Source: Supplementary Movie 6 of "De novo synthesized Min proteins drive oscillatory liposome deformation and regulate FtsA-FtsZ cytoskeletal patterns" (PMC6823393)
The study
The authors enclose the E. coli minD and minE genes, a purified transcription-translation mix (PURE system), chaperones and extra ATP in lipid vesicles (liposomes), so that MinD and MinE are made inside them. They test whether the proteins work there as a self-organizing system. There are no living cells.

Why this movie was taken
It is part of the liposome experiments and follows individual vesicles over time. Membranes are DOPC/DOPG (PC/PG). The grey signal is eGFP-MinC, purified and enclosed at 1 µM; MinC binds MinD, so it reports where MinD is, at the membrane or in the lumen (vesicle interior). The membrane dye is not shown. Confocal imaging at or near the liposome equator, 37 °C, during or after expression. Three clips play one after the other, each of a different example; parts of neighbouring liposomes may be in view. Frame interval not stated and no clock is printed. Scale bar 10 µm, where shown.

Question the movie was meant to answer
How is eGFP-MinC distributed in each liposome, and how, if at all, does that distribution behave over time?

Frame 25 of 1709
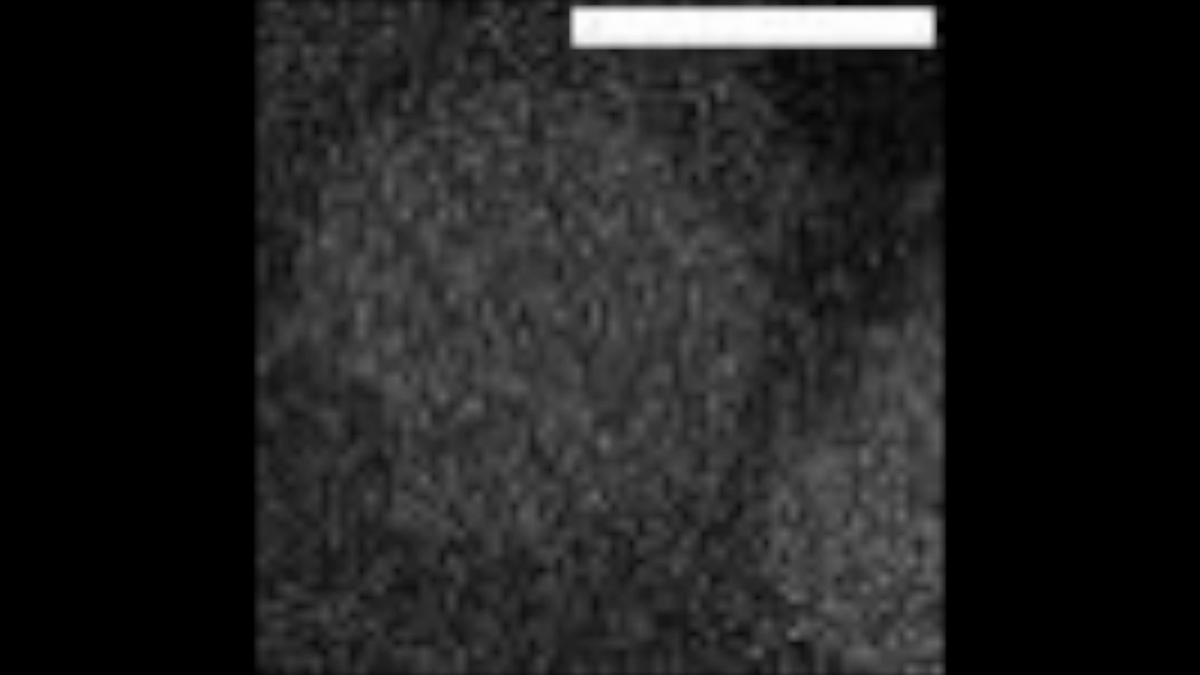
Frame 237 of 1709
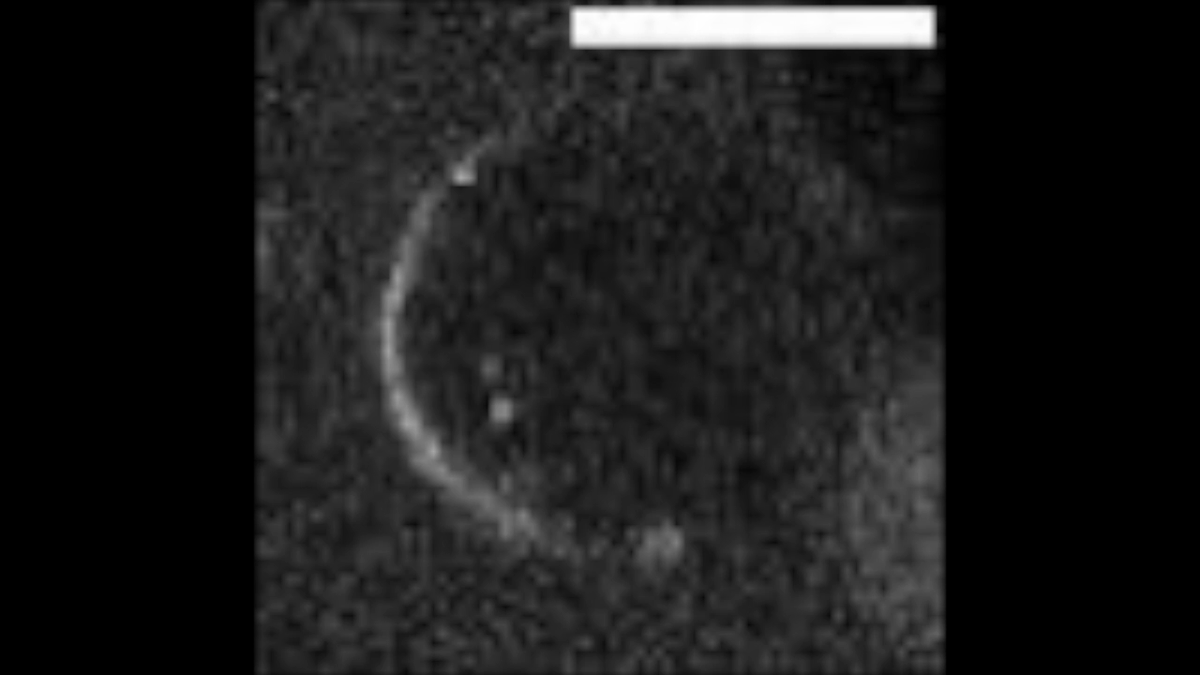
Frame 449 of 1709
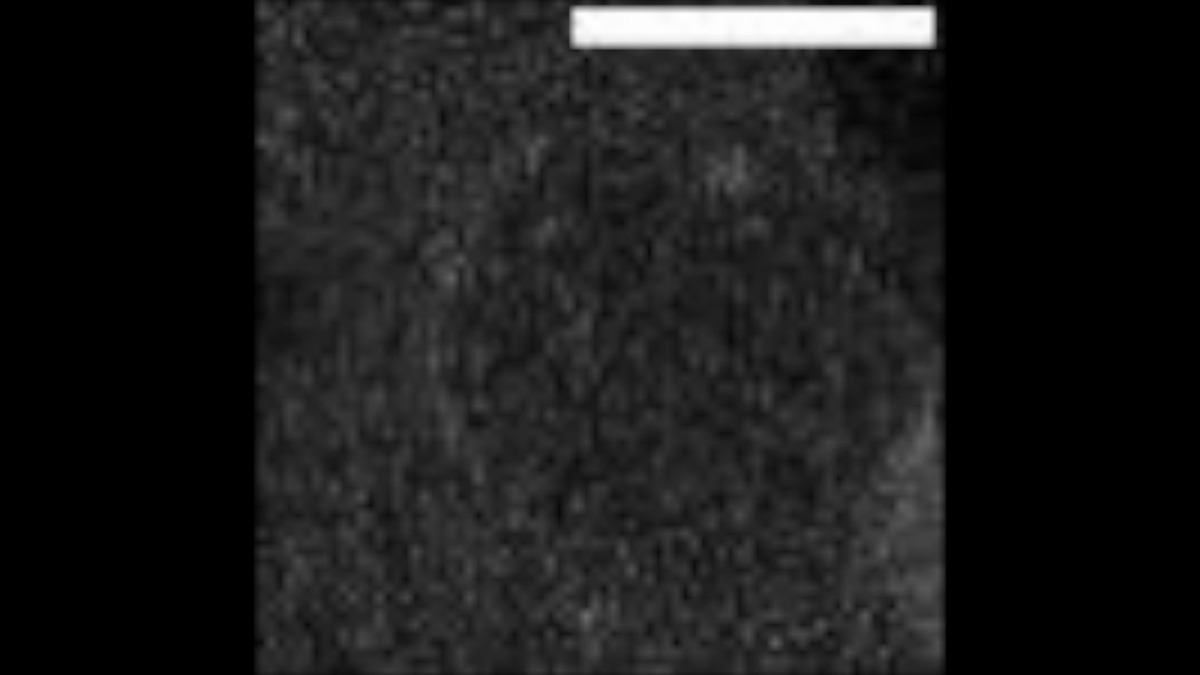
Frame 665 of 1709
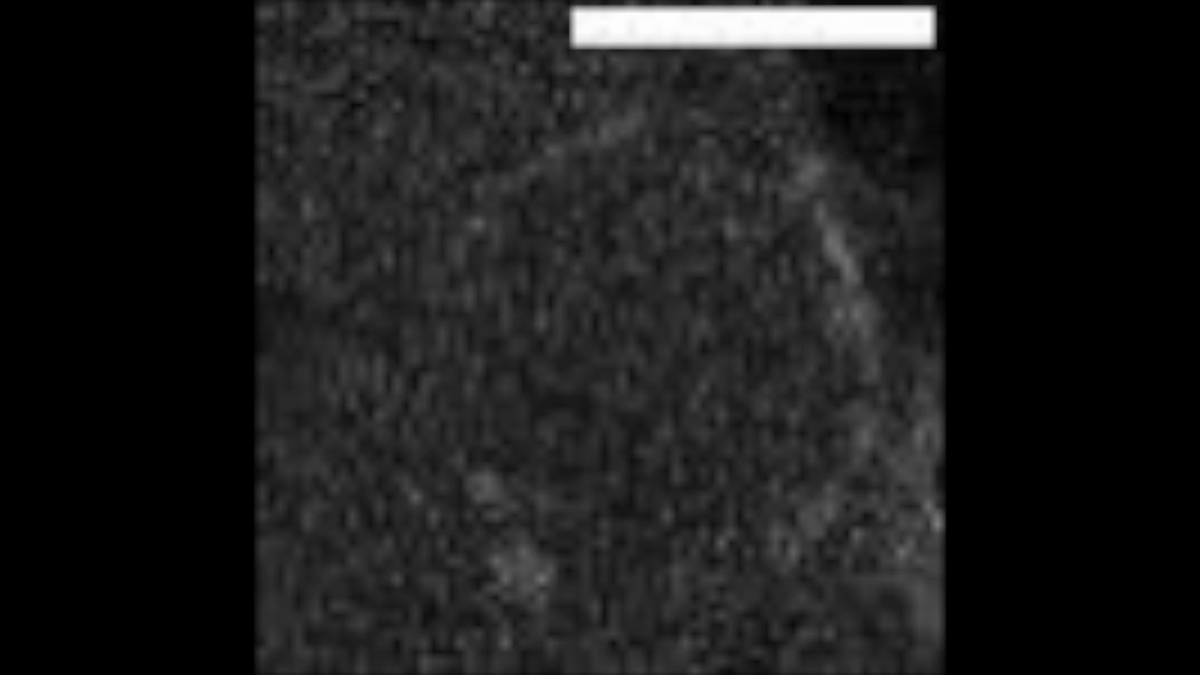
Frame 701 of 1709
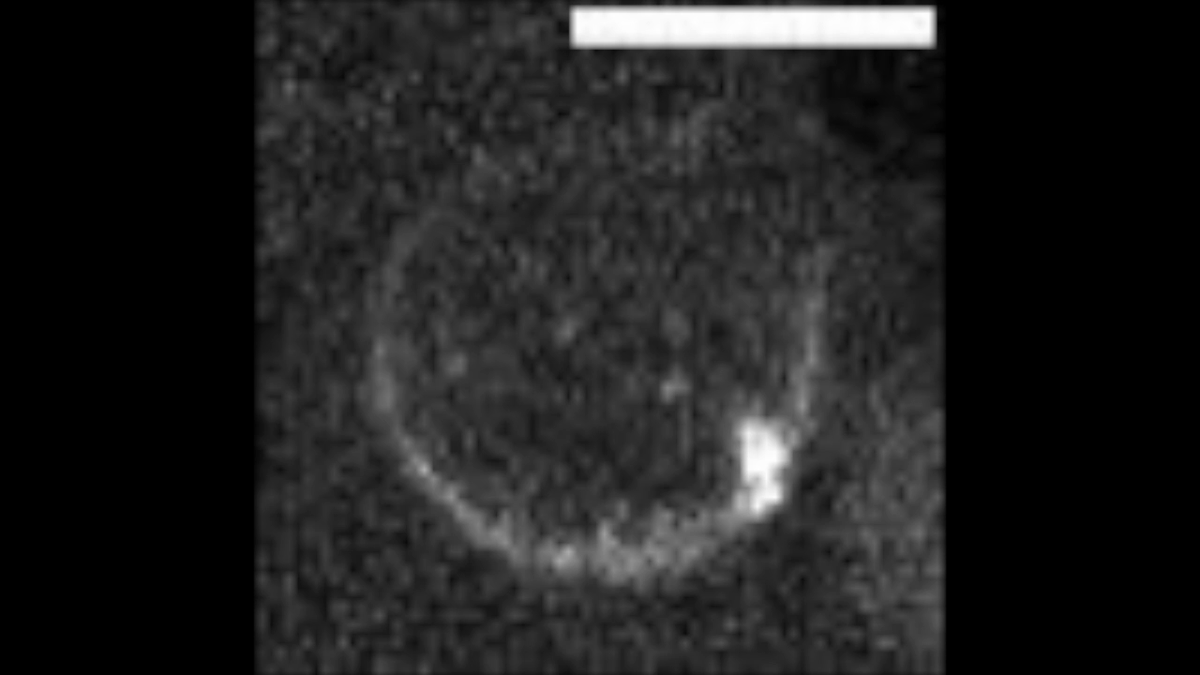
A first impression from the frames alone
The bud site may seed the break from uniform pulsing to circling. Seen: hazy, thickened signal already sits just inside the upper flank at frames 121 and 169, during whole-rim pulses. My notes record that after the incompletely released third pulse MinD gathered on a ring about 4 µm across on that flank and an arc spread from it. The ring lights up there again at 361, 506 and 602. Inference: a pre-existing irregularity (bud, extra membrane area or slow-releasing compartment) could hold MinD after the rest of the rim has released it and so seed the next round locally, turning a synchronous pulse into a wave. Established: geometry influences Min pattern selection and orientation. Alternative: protein levels drove the switch and the bud simply lay in its path. It is one event.

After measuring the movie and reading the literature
Even protein flashing can break at a bud
In two artificial cells with a bud-like bright spot, 3 of 3 breaks of even protein flashing began at that spot, but a third cell broke with no bud in view and flashing sometimes continued despite the bud, so whether the bud causes the break is untested.

What was not tested comes first. The clips show MinD's reporter only, without dye, depth or perturbation, so cause is open.

MinD binds the vesicle membrane and MinE releases it. A pulsing vesicle does this all round at once; circling or pole-to-pole vesicles do it in turn. The first reader proposed that a bud broke pulsing in one liposome.

The observation stands. The upper-right flank is hazy in 3 of 3 whole-rim pulses and releases late in 2 of 3. After the third, the lumen recovers to only 44 instead of 55-63, then darkens to 25 as the flank climbs to 143 and a ring appears. An arc spreads from it, the signal jumps across and then circles.

Checking again, I found a second case that my first report missed. In Movie 5's pole-to-pole clip a liposome with a bright cap makes four whole-rim pulses. After two of them the cap holds signal, the lumen recovers only partly, the cap surges while the lumen darkens, and an arc spreads before signal moves to the opposite end. So 3 of 3 breaks in two budded liposomes began at the bud. Over all four breaks seen it is 3 of 4: clip 2 broke at a slow upper-left sector with no ring in view, though near a neighbouring liposome.

Several measurements speak against the bud as a sufficient cause. A late bud was followed by another whole-rim pulse in 3 of 6 rounds. Movie 5's budded liposome went back to pulsing after its first break. In Movie 5's pulsing clip, 0 of 6 pulses with strong late rim blobs broke. In clip 1 a second late patch and another ring seeded nothing, and the uniform pulses did not start at the flank. What accompanies 4 of 4 breaks is incomplete lumen recovery, against about 18 of 18 full recoveries followed by another pulse; this is partly definitional.

I therefore read the bud as a likely starting place (about 60%) when release is incomplete, and the timing as probably kinetic, which is inferred. The claim covers these two liposomes only.

The paper plots both liposomes. Fig. 4a has an unremarked bright spot at the switch, and Fig. 3c's pole-to-pole kymograph an early bright patch; Fig. 5 and Supplementary Fig. 8 show no such break. The nearest paper opened, PMC9177070, reports pulsing then standing then travelling waves set by MinD binding and release, without a local starting site in the passages read. Litschel 2018, on budding with Min oscillations, was not opened. New is only the place of the break.

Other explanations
(a) The bud itself causes the switch (stronger form of the reader's idea): about 20%, a subset of the place reading. For: 3 of 3 breaks in budded liposomes. Against: 3 of 6 late-bud rounds did not break; reversion at 881; clip 2 broke without a visible bud; no unbudded rate could be measured.
(b) Bud as consequence: MinD loading deforms the membrane after random symmetry breaking: about 15%. For: the sharp ring in clip 1 appears only at 190 and is lost from view at 298 and 511. Against: haze from 64, and Movie 5's cap is present in whole-rim pulses before each break. Only MinD is imaged, so loss from view is uninformative.
(c) An attached or inner vesicle with its own rhythm, or out-of-plane movement: about 15%. For: in Movie 4 a ring beside a large liposome lights and fades while the large arc hardly changes; no dye. Against: phase-locking and lumen loss as the ring loads.
(d) Parameter drift alone, the bud merely lying in the path: about 10%. For: clip 2; later work shows mode set by binding/release balance. Against: same place in 3 of 3.
(e) Display, bleaching or drift artefact: under 2%; outside background flat at 38-45 in clip 1. Saturation limits bud brightness in Movie 5 (250).

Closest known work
Nearest opened: PMC9177070 (passages), purified Min in artificial cells: pulsing, then standing, then travelling waves, with mode set by the balance of MinD binding and dissociation. Same: order of modes. Differs: no bud or local starting site in the passages read. What is left as new: breaks from pulsing starting at a bud, 3 of 3 in two liposomes, after incomplete release.
PMC7986748 (opened, passages): Min oscillations deform flat vesicles and induce buds, the reverse direction of effect.
Not opened: PMC6391971 (Litschel 2018 'Beating vesicles', seen only in a reference list; from memory, periodic budding in step with Min oscillations; my first report gave a wrong id); PMC6667215, PMC5217063, PMC6117030 (abstracts or openings: confinement and geometry affect Min patterns); PMC10110617, PMC7659017 (abstracts: simulated waves altered by membrane deformation or budding, not Min-specific). These could contain a closer match.

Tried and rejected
Repeated frames removed. Extra brightness at pulse peaks as the cause of the residual in clip 1: rejected. Pulse onset at the flank: not found. Background drift: rejected in clip 1. Clip 2 kymograph was contaminated by the scale bar at about 246-312 deg and was re-measured with it masked. The late-residual statistic also fires on mobile blobs that do not lead to a break, so it does not predict switching alone. Movie 5 pole-to-pole was measured with fixed regions while the liposome moves, so no z score is given. Clip 3 (reversal) not analysed.

